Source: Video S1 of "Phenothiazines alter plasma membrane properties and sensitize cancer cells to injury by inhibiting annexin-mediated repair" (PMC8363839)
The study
The authors ask how phenothiazine drugs, mainly trifluoperazine (TFP), affect plasma membranes and annexins, calcium-dependent membrane-binding proteins involved in plasma membrane repair. They use injured cancer cells, artificial membranes and simulations.

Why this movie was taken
It is the no-drug condition for ANXA2, to be compared with a matching movie with 15 µM TFP. There are no cells. Flat lipid bilayer patches (POPC/POPS, 9:1) with free edges lie on a continuous primary membrane on mica, in buffer with 2 mM calcium, at 22 °C. The patches model membrane near an injury. The single grey-scale panel shows the membrane dye DiD by epifluorescence (40x objective); it does not show the protein. Recombinant human ANXA2 is added to the fluid; the exact moment of addition is not given, nor is it clear whether this protein carries a GFP tag. The printed clock is min:s, from 00:00 to 04:17. Scale bar 50 µm.

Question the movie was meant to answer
Does the shape or area of the membrane patches change after ANXA2 is added, and if so how, where and when?

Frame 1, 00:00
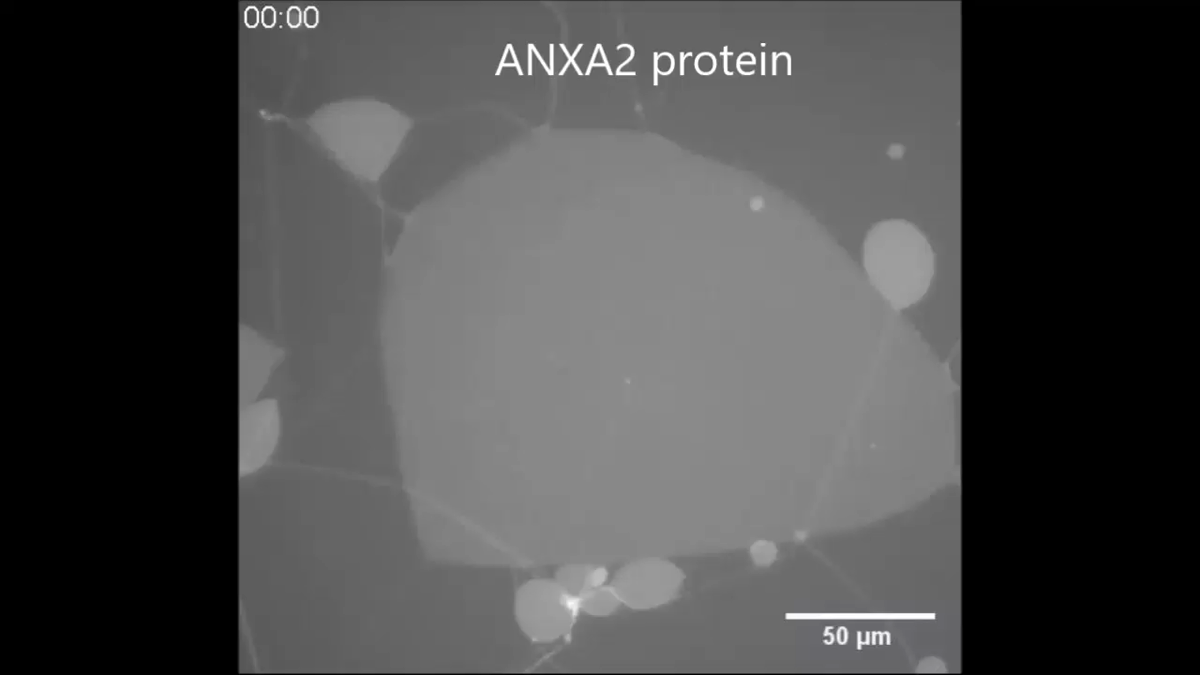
The system is a cell-free stand-in for plasma membrane beside a wound: a fluid POPC/POPS bilayer patch resting on a continuous supported bilayer, with a free edge like that of a hole. The patch is held flat mainly by weak attraction to the membrane beneath, across a thin water layer. Exposing lipid tails at the rim is costly, so the edge carries line tension, and lipids there probably curl into a tight cap.

ANXA2 binds the negatively charged PS headgroups through calcium, which the buffer already supplies. In other work, annexins bound near free edges can bend or roll membrane, a proposed way of drawing wound edges together. The experiment asks whether binding alone, without drug or cell machinery, can overcome the adhesion keeping the patch flat.

At 00:00 the main patch, nearly 200 µm across, is spread and intact. Its even DiD signal, one step above the surrounding primary membrane, fits a single extra bilayer, and its smooth margin shows no thickened rim of rolled lipid. Straight stretches meeting at corners, some joined to lipid threads, suggest local pinning. The smaller, brighter bodies probably hold additional stacked bilayers or vesicles. ANXA2 is invisible here, so this flat shape cannot tell us whether any has bound.

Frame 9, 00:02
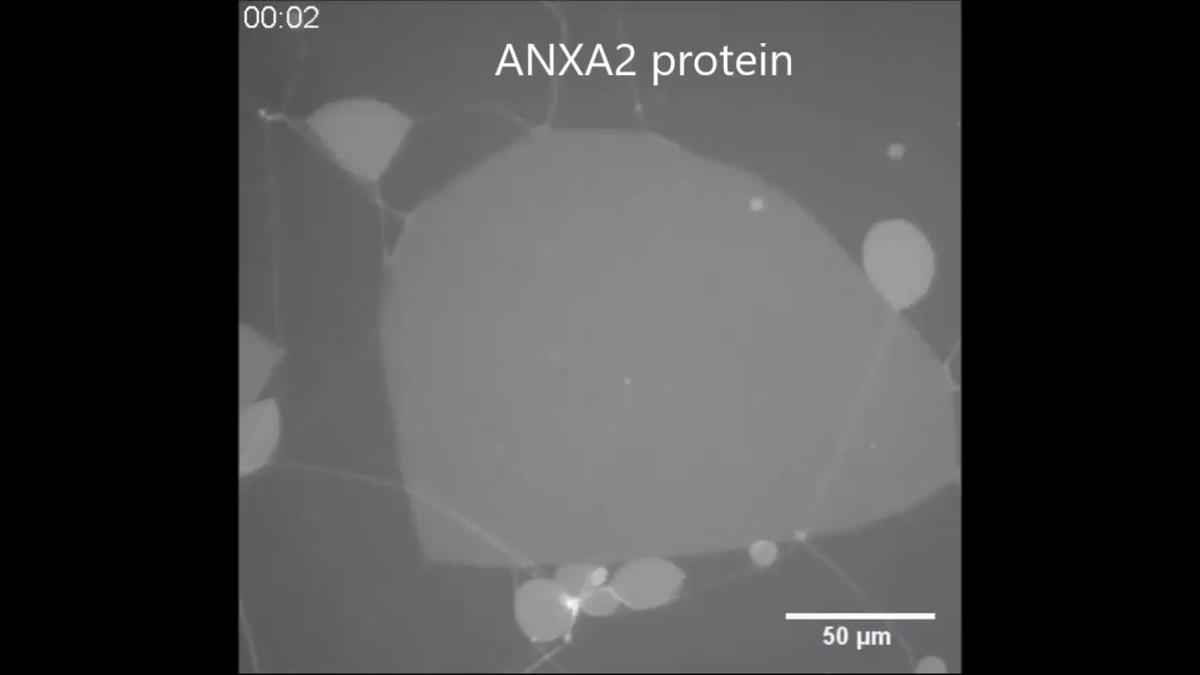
The patch holds its shape over these two seconds: its free edge has not retracted, thickened or curled anywhere, and its corners stay where they were beside the lipid threads and the neighbouring stacked bodies. A fluid bilayer with a costly open rim would shrink if line tension won, so adhesion to the primary membrane, probably helped by pinning at the corners, still balances the edge at this point. The slightly crisper threads lying across the patch are within what a small focus shift would give.

This stillness does not separate two possibilities: ANXA2 may not yet have reached the membrane, or too little may have bound through calcium to PS to bend the edge. The interval therefore serves as a short baseline against which any later movement of the rim can be judged.

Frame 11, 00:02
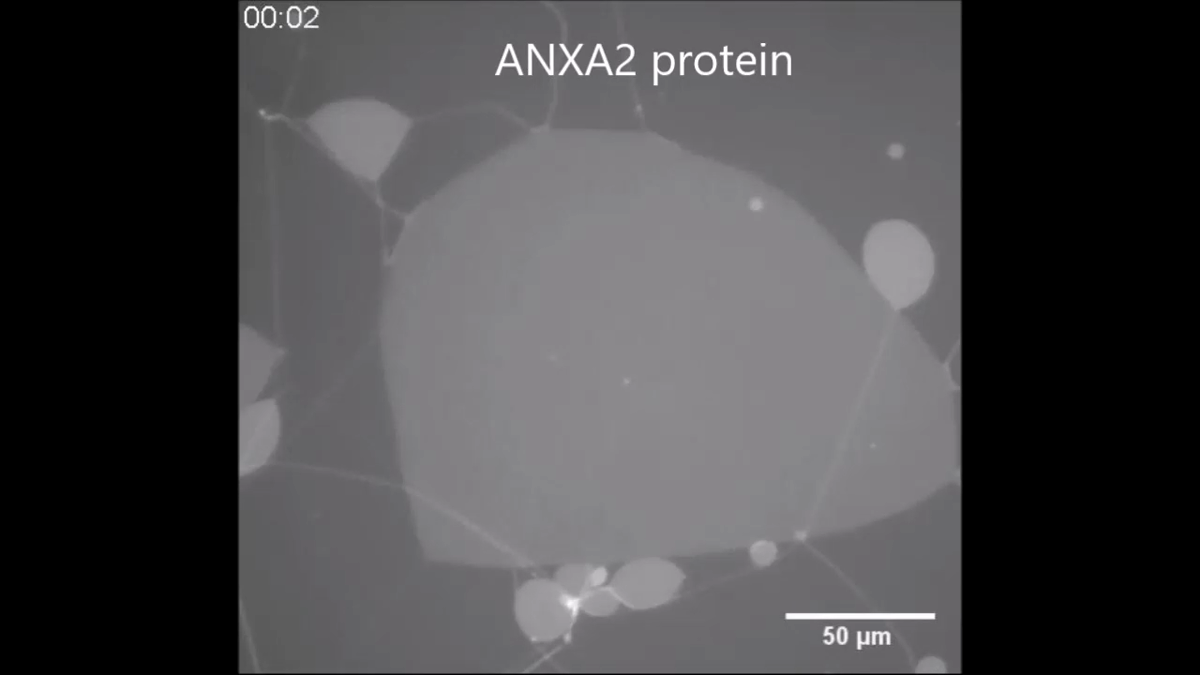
The membrane system stays at rest: within the same clock second, the large patch keeps its outline, and its free edge shows neither retraction nor a bright rim that would mark rolled bilayer. Even where lipid threads join the patch to the neighbouring wedge-shaped patch, a likely place for any pull on the edge to show, the corners and the small notch between them hold their position. Adhesion and pinning therefore still balance line tension at the rim.

With so little time elapsed, this only extends the baseline. It cannot say whether ANXA2 has arrived, because the DiD signal reports lipid and not protein, and bound protein might need to build up on the PS headgroups before it bends the edge.

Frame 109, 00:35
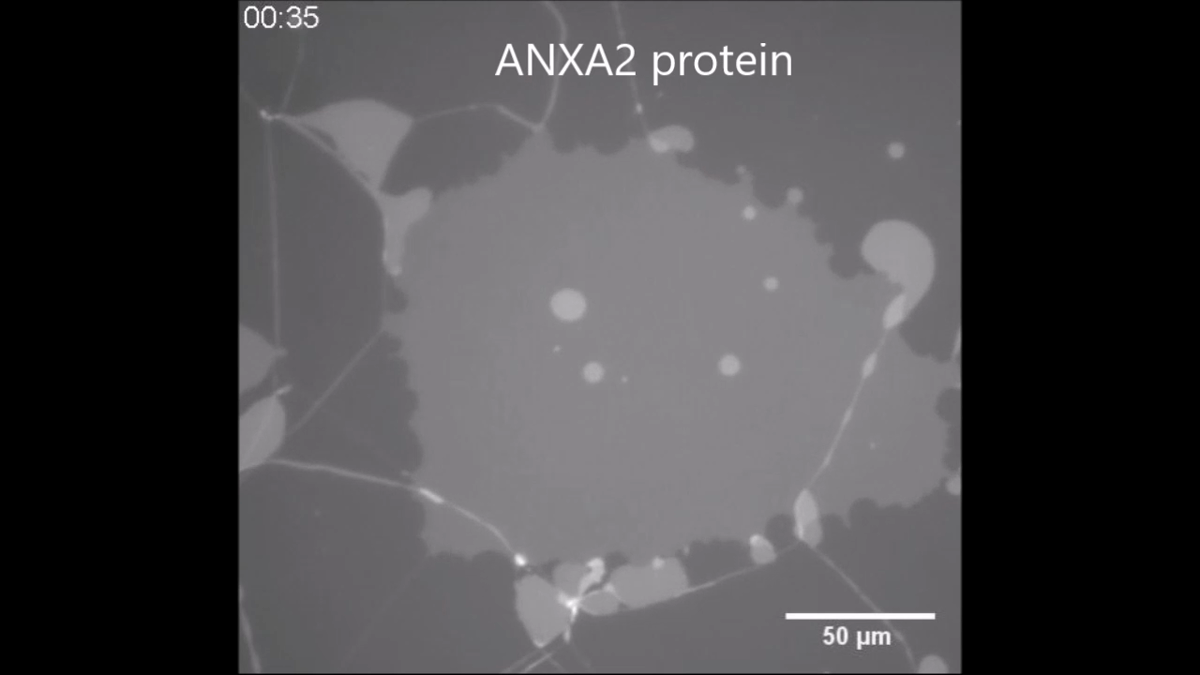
The patch's free edge has lost its balance with adhesion: after resting for about 20 s, it begins to give way by 00:24 at several sites, including the left margin and thread junctions, and by 00:29 the whole perimeter is scalloped. By 00:35 the patch has lost about 7% of its area, while some thread-joined points lag as projections, supporting the idea of pinning. The delay and near-simultaneous onset fit ANXA2 arriving from solution and binding PS until a threshold is passed, although DiD cannot show this. A large out-of-focus body drifting over between 00:24 and 00:30 lightens patch and primary membrane alike, so that passing brightening is not a membrane response.

The patch interior responds almost as early as the rim. Four round bodies grow from faint spots already present in the flat patch, the upper-left one from about 00:25, two more from about 00:30 and the last from about 00:32, while the two brightest spots there stay small. At the rim, membrane fills the notch beside the wedge-shaped patch and threads swell into beads, but no thick bright roll follows the edge. In earlier work on similar patches, ANXA2 started blebs at small interior defects while the outer edge retracted, rather than rolling it up (PMC6037701). Blebs are therefore the likeliest reading here, although discs of extra bilayer remain possible.

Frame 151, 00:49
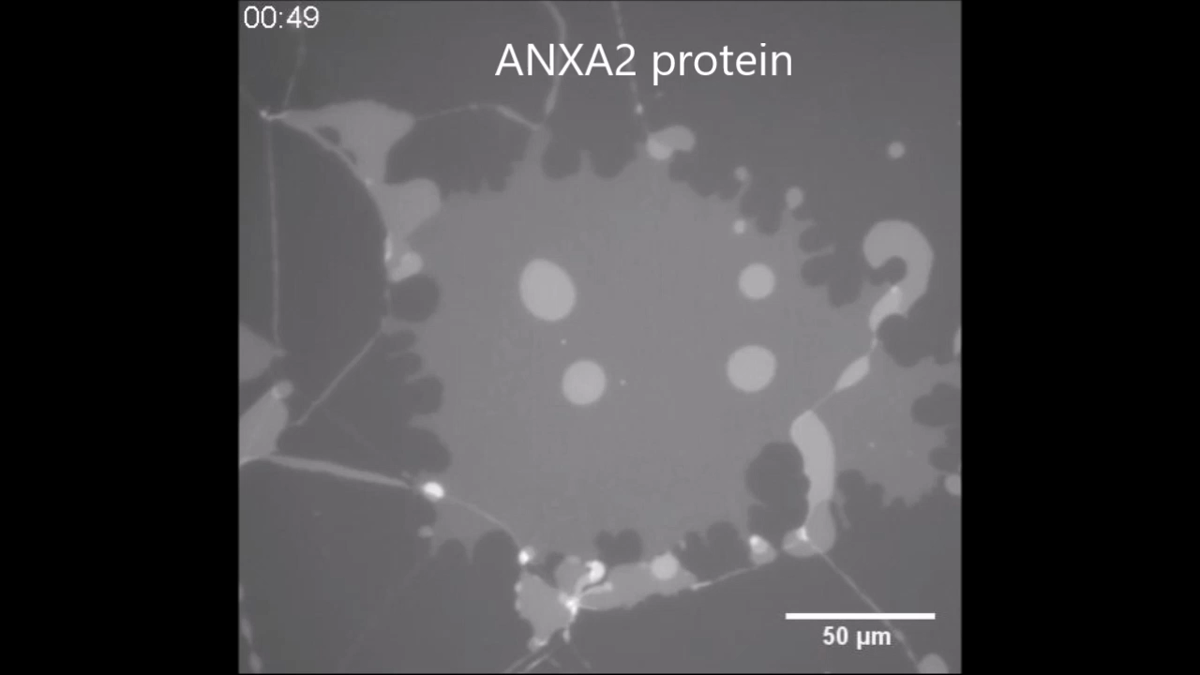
The patch keeps losing its free edge, now at roughly 200 µm² per second, as a branching front rather than an even retreat. Rounded bays cut into the margin all round, leaving narrow fingers between them, many ending at threads or bright bodies. This pattern fits membrane giving way where it is weakly held while pinned points lag. The nearby wedge- and crescent-shaped stacks are also being notched.

Some lost lipid has probably moved into raised membrane. The four larger interior bodies grow from about 4–12 µm to 12–20 µm across, while the two tiny spots stay small, so growth extends the same four seeds. Their uniform brightness and sharp margins suggest flattened bodies rather than tall domes. They stand above the patch by about 1.4 times the patch's own step over the primary membrane, so one extra bilayer and a flattened bleb holding two cannot be told apart. Along the right-hand thread, a similar body lengthens as a bay widens beside it, suggesting local transfer.

Growing ANXA2 blebs have been described as drawing in patch lipid while the edge retracts (PMC6037701). Here the four bodies gain only about a fifth of the area the patch loses, or two fifths if each holds two layers, so they cannot account for the whole retreat. The front still has no continuous bright roll, so the rest may sit in edge bodies and fine folds or have left the surface.

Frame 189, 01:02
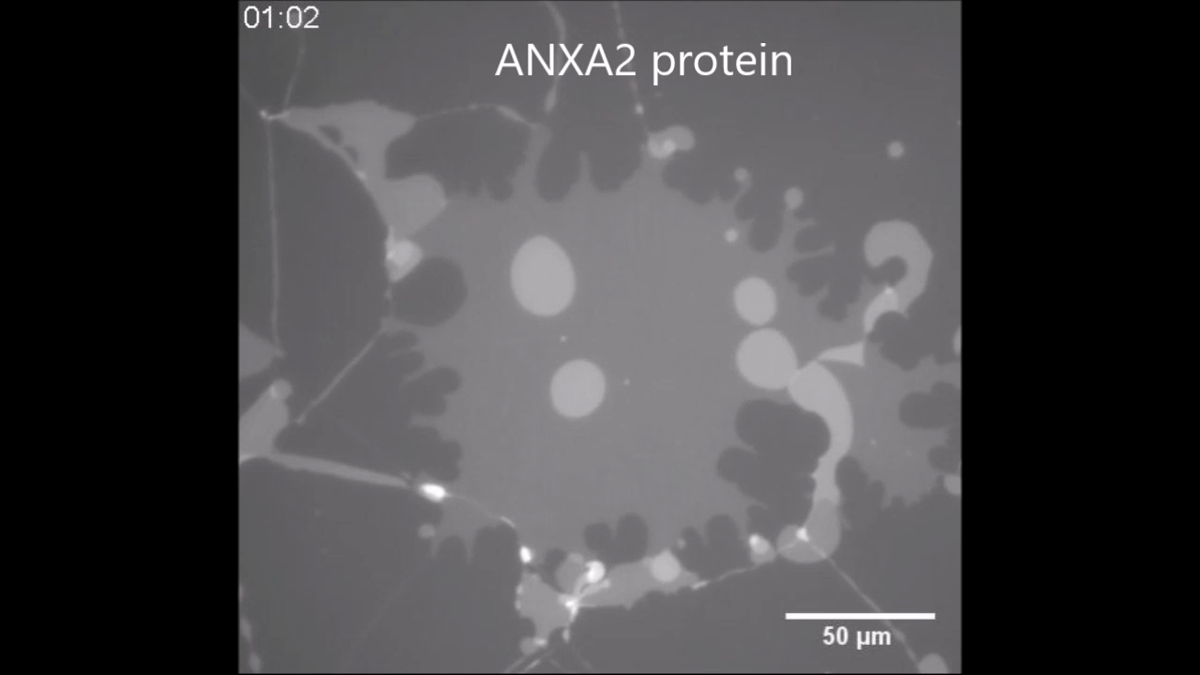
The patch keeps losing its free edge: the bays deepen and split into lobes, and the large bay beside the right-hand thread cuts roughly 10 µm further in, close to 1 µm per second. The bays expose a floor like the surrounding primary membrane, so retreat is confined to the upper bilayer, the layer with a free rim. The unbranched left bay is a reminder that local adhesion probably shapes each front.

The four discs keep widening by a few micrometres while still inside intact patch, so they are probably fed by lipid flowing through the fluid bilayer. Together they gain less area than that one large bay clears, so much of the lost lipid is still unaccounted for.

The two right-hand discs converge as the upper one shifts and the lower one broadens toward the thread-associated body, whose tip swings inward to meet it. Their outlines remain distinct, so this is contact or overlap, not demonstrated fusion. The thread bending and its beads widening into a strip suggest that pinning there is loosening.

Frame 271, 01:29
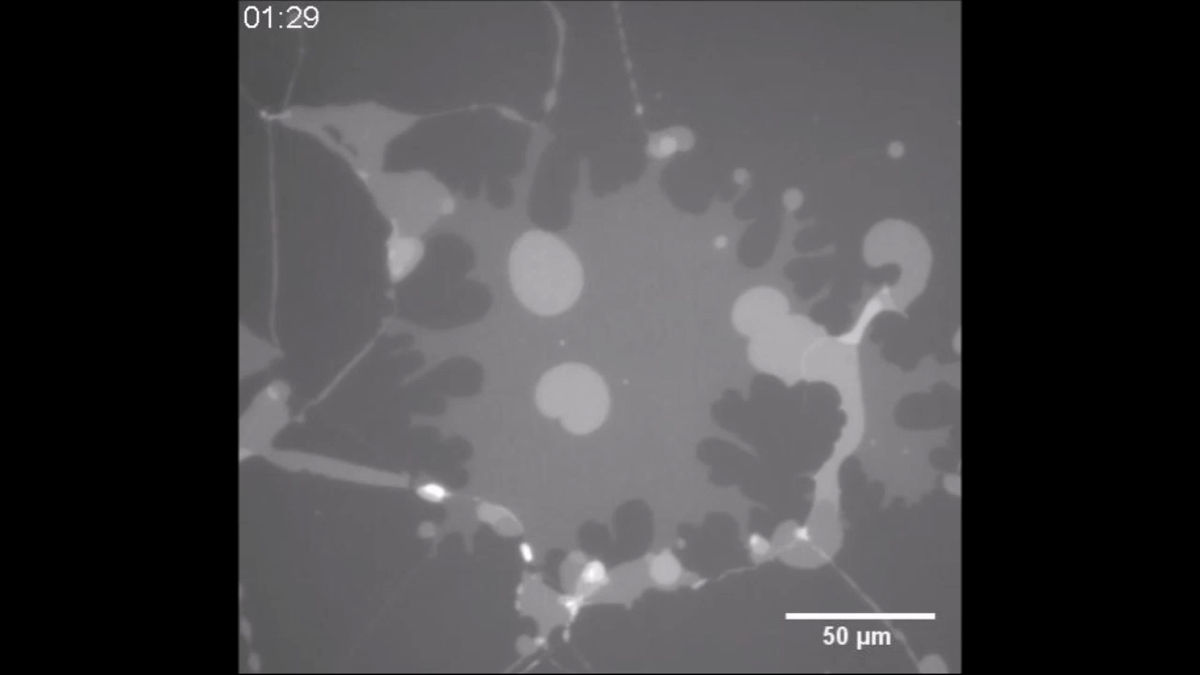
The patch keeps giving up area at its free rim, but more slowly: the large bay beside the right-hand thread advances roughly 6 µm in 27 s, against nearly 1 µm per second before. Lost PS sites, depleted ANXA2 or stronger local adhesion could each explain this. The left bay I called unbranched now splits into lobes, so branching seems a general feature of the retreating front. One upper bay reaches the edge of the upper-left disc.

Extra bilayer keeps accumulating. The lower-left disc gains a second lobe, and a new flat body grows along the lower-left thread, so not all growth extends seeds visible from the start.

The right-hand discs and thread-associated strip now form one cluster. Its brightness does not double where they meet, favouring side-by-side contact over broad stacking. A fine bright seam separates strip from disc, perhaps a narrow overlap or fold. The two discs show no seam but keep their waist; freely fused fluid membrane would tend to round up, so fusion remains unproven.

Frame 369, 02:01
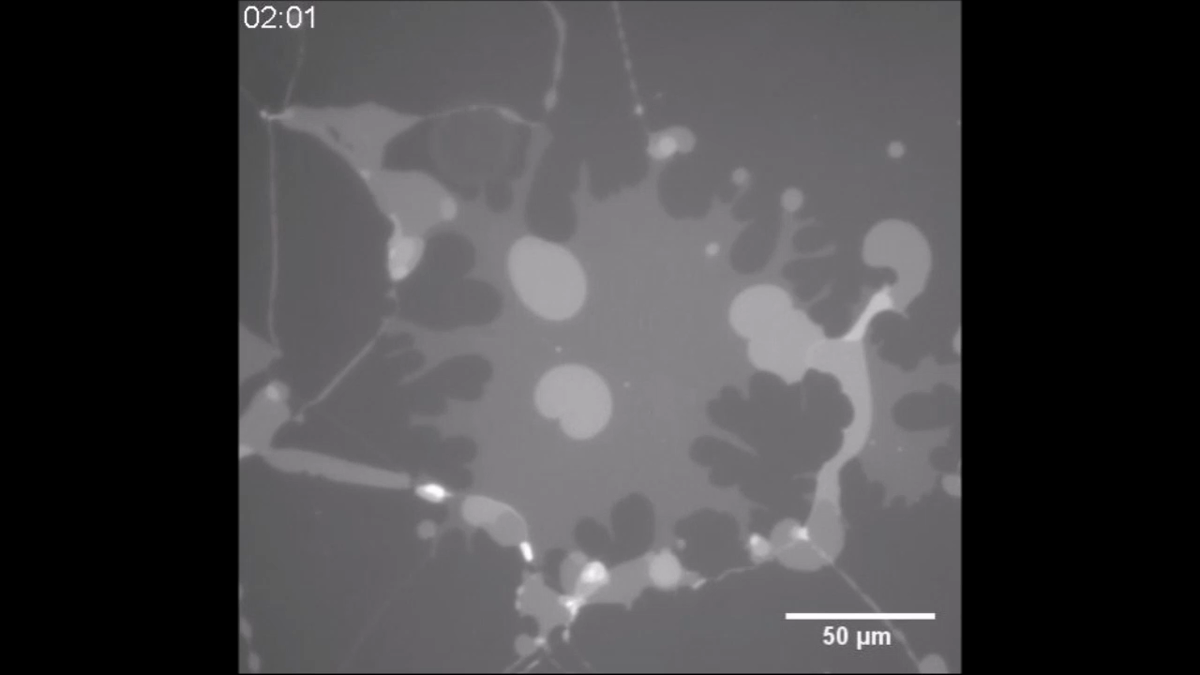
The patch still loses area at its free rim, but the process is running down: the large right-hand bay gains only about 2 µm and the left bays about 3 µm in 32 s, under half the previous pace. The bays keep their branching while a broad central region stays flat, so adhesion may be regaining balance with the forces at the rim. Depleted ANXA2 or lipid supply limits remain alternatives.

Extra bilayer also grows more slowly, with small gains in the left discs and clearer swelling of the body on the lower-left thread. Where the upper bay meets the upper-left disc, the disc flattens and tilts away, suggesting that the retreating edge displaces it. The right-hand discs' waist fills in, making fusion more likely though unproven, while the seam beside the strip persists.

A gap in the wedge-shaped stack narrows, probably as line tension closes it. The faint, defocused ring near the wedge probably lies above the surface; nothing shows it came from the patch.

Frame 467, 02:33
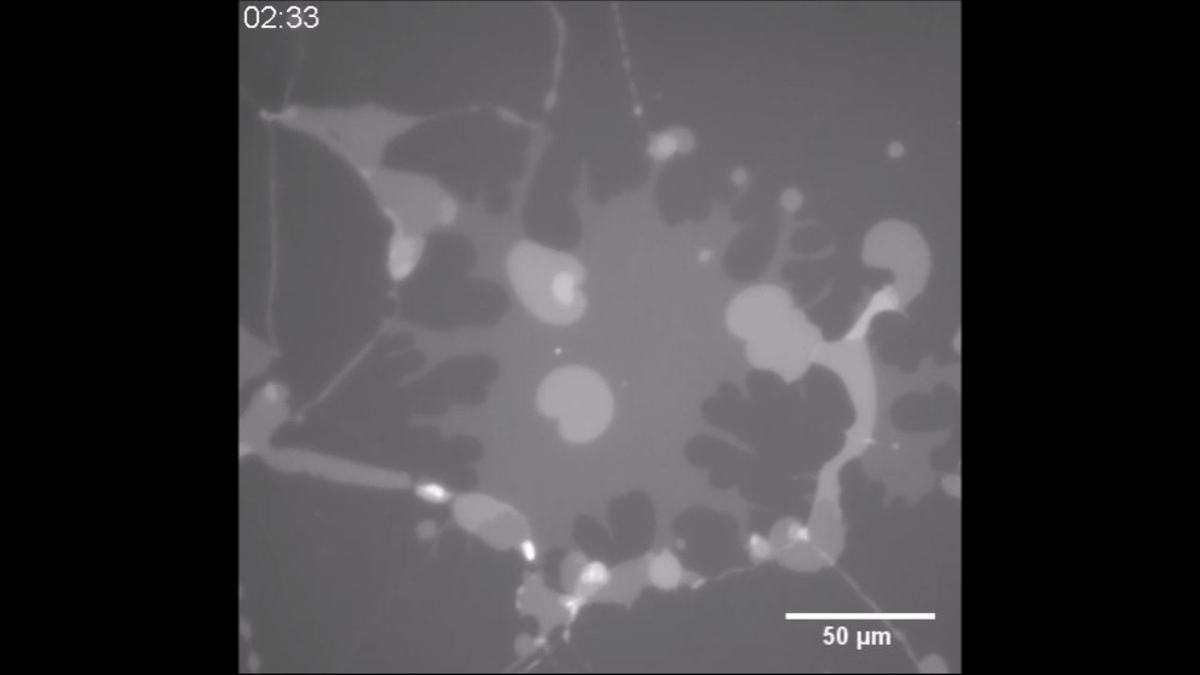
The patch keeps retreating, and a second, faster event occurs on one of its stacked layers: the upper-left disc buckles inward at its right margin. After staying smooth through 02:22, that margin gains a bright spot at about 02:24, and within a second or two a notch lies outside it; the brighter body enlarges inward through 02:33. Local loss beside local gain is the clearest sign so far of membrane folding or being drawn inward onto itself. The body, roughly 10 µm long, looks larger than the notch, so lipid probably also flows in through the disc. Bound ANXA2 may have bent the margin, but sudden loss of pinning or a vesicle landing there could also explain it.

The bays advance about another 2 µm, and the patch still loses roughly 20 µm² per second, as in the previous half minute, so the slow retreat persists rather than stopping. The body on the lower-left thread still enlarges, and the wedge's gap is nearly gone. The defocused ring drifted across the patch and vanished by 02:22 without leaving a mark, supporting an object in the fluid above.

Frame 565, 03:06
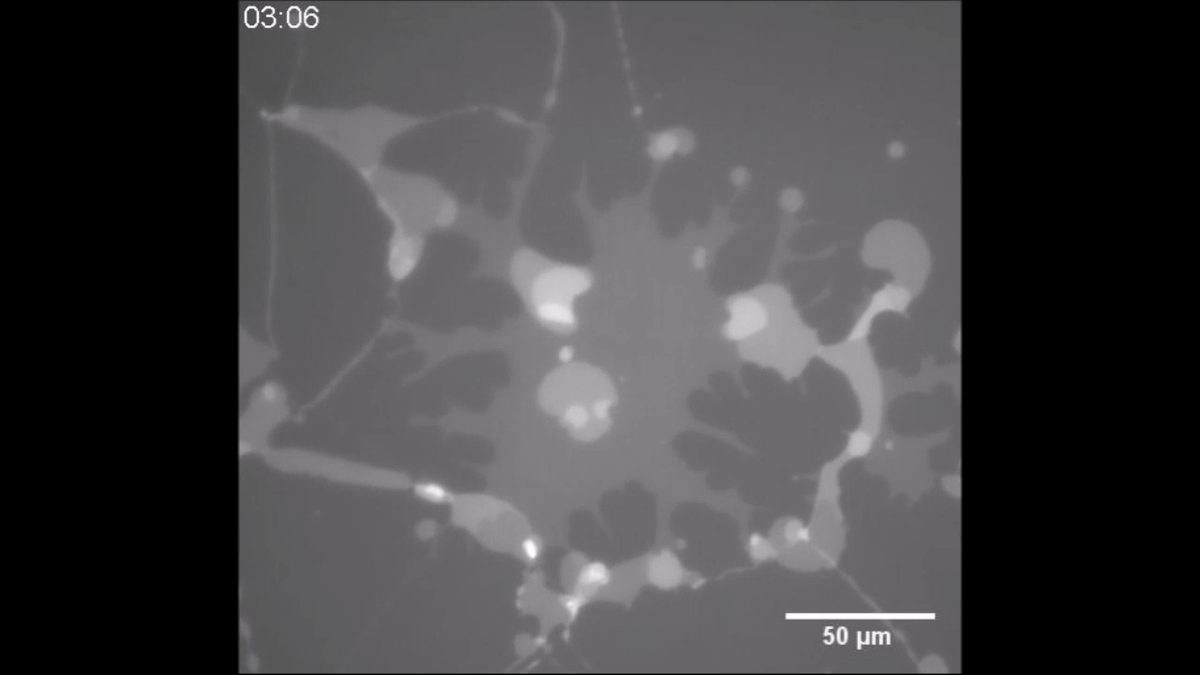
The stacked discs now fold inward one after another, so the buckling of the upper-left disc was not a local accident. A brighter body appears at the left margin of the right-hand cluster by 02:39, at the lower-left disc's old notch by 02:51, and at a second site on that disc by 03:01. Each grows inward beside an indented margin. The repetition weakens chance vesicle landing and favours a shared cause, probably ANXA2 bending these edges, though none is visible. In the upper-left disc, a still brighter tier forms within the first from 02:55 as the surrounding disc shrinks, suggesting folded membrane stacks again.

The tiny spot between the left discs extends into a short, swivelling rod, then becomes a round body by 03:01, perhaps a lipid tubule collapsing into a vesicle.

The patch's own retreat speeds up again at the same time. It loses about 44 µm² per second, twice the rate of the previous half minute, and bays on both sides and along the lower rim all clear more area, with the large right-hand bay advancing more than 4 µm. The process had therefore not simply run out of ANXA2 or lipid supply. The discs may draw lipid from the patch as they fold, or further protein binding may drive both changes; the timing alone cannot decide.

